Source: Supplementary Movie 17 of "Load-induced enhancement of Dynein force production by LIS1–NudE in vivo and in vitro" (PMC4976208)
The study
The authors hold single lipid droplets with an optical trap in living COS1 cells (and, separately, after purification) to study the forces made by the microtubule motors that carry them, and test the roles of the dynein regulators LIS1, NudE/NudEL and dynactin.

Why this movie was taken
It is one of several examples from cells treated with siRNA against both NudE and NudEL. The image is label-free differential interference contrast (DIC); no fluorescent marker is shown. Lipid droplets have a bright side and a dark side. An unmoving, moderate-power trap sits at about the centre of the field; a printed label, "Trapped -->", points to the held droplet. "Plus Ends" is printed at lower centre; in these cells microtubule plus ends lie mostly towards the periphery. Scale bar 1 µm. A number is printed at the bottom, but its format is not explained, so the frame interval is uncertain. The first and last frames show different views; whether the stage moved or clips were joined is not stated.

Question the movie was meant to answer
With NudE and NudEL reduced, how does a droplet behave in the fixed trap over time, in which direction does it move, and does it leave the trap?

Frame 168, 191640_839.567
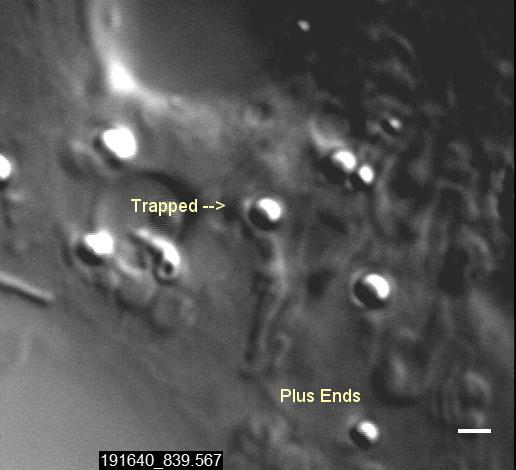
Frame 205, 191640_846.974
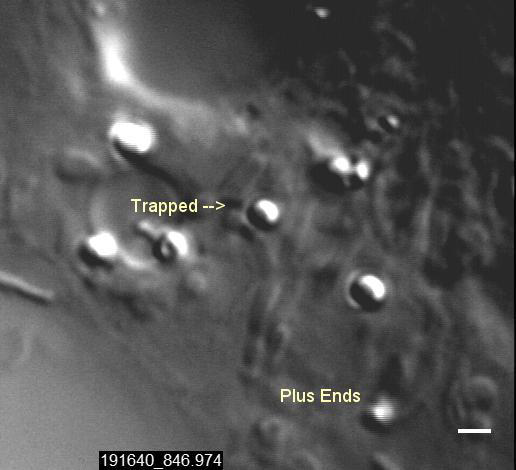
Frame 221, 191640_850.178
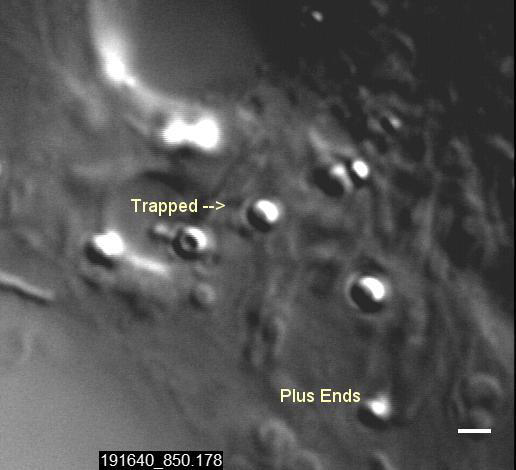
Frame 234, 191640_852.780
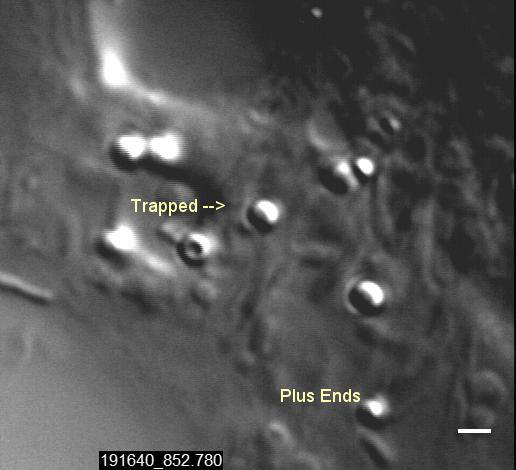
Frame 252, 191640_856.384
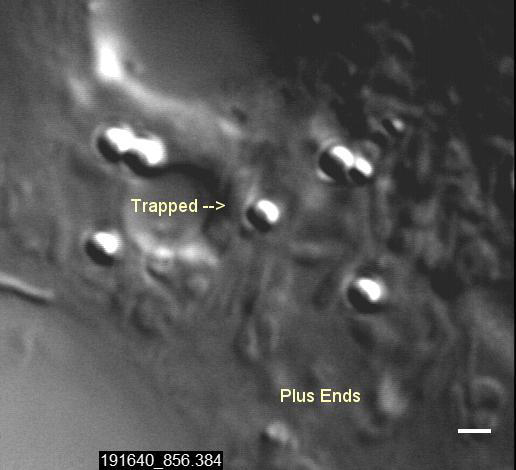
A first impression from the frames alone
Only two inward pulls in 69 s, about 20 s apart, the second smaller and shorter. Frames: the held droplet moves about 0.13 µm away from the plus-end side for about 2.4 s (838.6-841.4 s, including its return). It later moves about 0.07 µm for about 1.6 s. Each time it falls back within about 0.4 s, and no comparable plus-end excursion is seen. Established: without knockdown, minus-end force and hold time tend to grow over successive attempts in COS1 cells [PMC6335402]. Inference: the adaptation to load may be missing and dynein may re-engage rarely. Two events cannot show a trend, and very small pulls would be missed.

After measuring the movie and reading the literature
Trapped droplet pulls briefly without NudE and NudEL
One lipid droplet held by laser tweezers in a cell short of NudE and NudEL makes two clear and up to four brief inward tugs in 70 seconds without escaping, a behaviour the source paper already measures and plots for many droplets.

What could not be tested comes first. These are single example movies, without force calibration or a matched control, so neither the cause of the pulls nor a trend across attempts can be tested here. One companion movie goes against part of the reading.

In this one droplet, two inward pulls are clear. At frames 164-176 it moves up and right, away from the cell edge and plus-end label, to about 104 nm (peak 117 nm), then snaps back; frame 176 caught the fall, its interlaced fields about 45 nm apart. At 270-276 a second pull reaches about 84 nm for about 1.4 s. It is smaller and shorter, about 19 s later, as the reader said.

'Only two' fails. From soon after capture to frame 61 the droplet was displaced upward, peaking at 75 nm, then dropped 50 nm in one frame. A weak ramp at 199-208 ended in a 39 nm drop. The largest of 94 quiet steps is 18 nm, and at all four falls the rod and right background move 18 nm or less. Both events resemble the paper's failed attempts, but automatic detectors missed both, and trap settling could explain the first. Counting all four, peaks run 75, 117, 44, 94 nm and gaps 20, 4 and 12 s: no sustained growth, no decline and no steady long wait.

Other movies give mixed support. Neither of the two other knockdown movies opened shows an escape. Movie 15's marked event is a plus-end kick, followed by 'No further big attempts..'. Movie 16 is displaced by about 80-100 nm for long stretches, so rare inward pulls are not general: 0 of 2 repeat the exact pattern. Control Movie 9 escapes. Control Movie 3 makes repeated, larger excursions, but there too a smaller one follows a larger, so that detail is not specific to knockdown.

The biology is in the source paper. NudE/L siRNA leaves first attempts normal and removes adaptation. Fig 2h plots about 15-20 s between attempts, without the control shortening. Fig 3 shows lower minus-end force after attempt 1 and unrising hold times of 2-3 s. Supplementary Fig 2h,i show single traces, with a legend saying force falls after attempt 1. PMC6335402 extends this, with growth in control, decline under CDK5 knockdown, and NudEL knockdown-and-replacement.

Dynein as the source is inferred from direction alone. The proposed pooled experiment was largely done. What remains is one droplet's sequence, an ordinary example with attempts undercounted.

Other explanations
1. Chance order in one droplet explains 'second smaller and shorter': about 0.6, compatible with the main explanation. A control droplet also shows a smaller pull after a larger one (Movie 3, returns at frames 221 then 247), so the detail is not specific to knockdown.
2. Whole-field shift, focus or tracking artefact for B and D: under 0.05.
3. A is trap settling or re-centring after capture: about 0.25. For: starts near capture, purely upward. Against: second rise at frame 40, relaxation at 52-55, one-frame drop with rod and right background moving 15 nm or less. Trap steering itself was not recorded, so this is not excluded.
4. Contact with moving organelles or the nearby vacuole-like object: about 0.1 for B and D, higher (about 0.25) for C, whose rise is slow and small.
5. Frequent pulls below video resolution: cannot be excluded. The paper scored attempts with a 2 kHz detector as well as video.

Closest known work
Nearest: PMC4976208 (source; opened): same cells, cargo, perturbation, readouts and conclusion, pooled and at high time resolution. PMC6335402 (opened by passages): COS-1 droplets; WT force and persistence rise with attempt; CDK5 knockdown makes both fall; 14-3-3ε knockdown abolishes the rise; NudEL knockdown-and-replacement measured by attempt (70% knockdown). Differs: other perturbations, not this movie. Other hits seen as abstracts only. Left as new: only this droplet's own sequence of displacements, which carries no new conclusion.

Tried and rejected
Lower-left rod as long-term drift reference: hit fit bounds before frame 39 and drifts with the cell; usable only frame to frame. Phase correlation: left patch erratic, lower patch locked on to the printed label. My first wording, that the right background moved under 0.05 px at the fall of A, was too strong: the template fit gives about 14 nm. Running-baseline detector found only B and D; 6-sd step detector found B, D and the disturbance at 301, missing A and C; it found control Movie 3 returns at 48, 155, 221, 247. 'Sparse excursions' in Movie 16 rejected: medians of 93 nm in frames 20-62, 97 nm in 115-135 and 79 nm in 155-300 (about 29 s) from the late baseline, falls at 343 and 407; drift of the trap or cell is not excluded there. Matching to Supplementary Fig 2h or 2i: timing and direction do not agree.

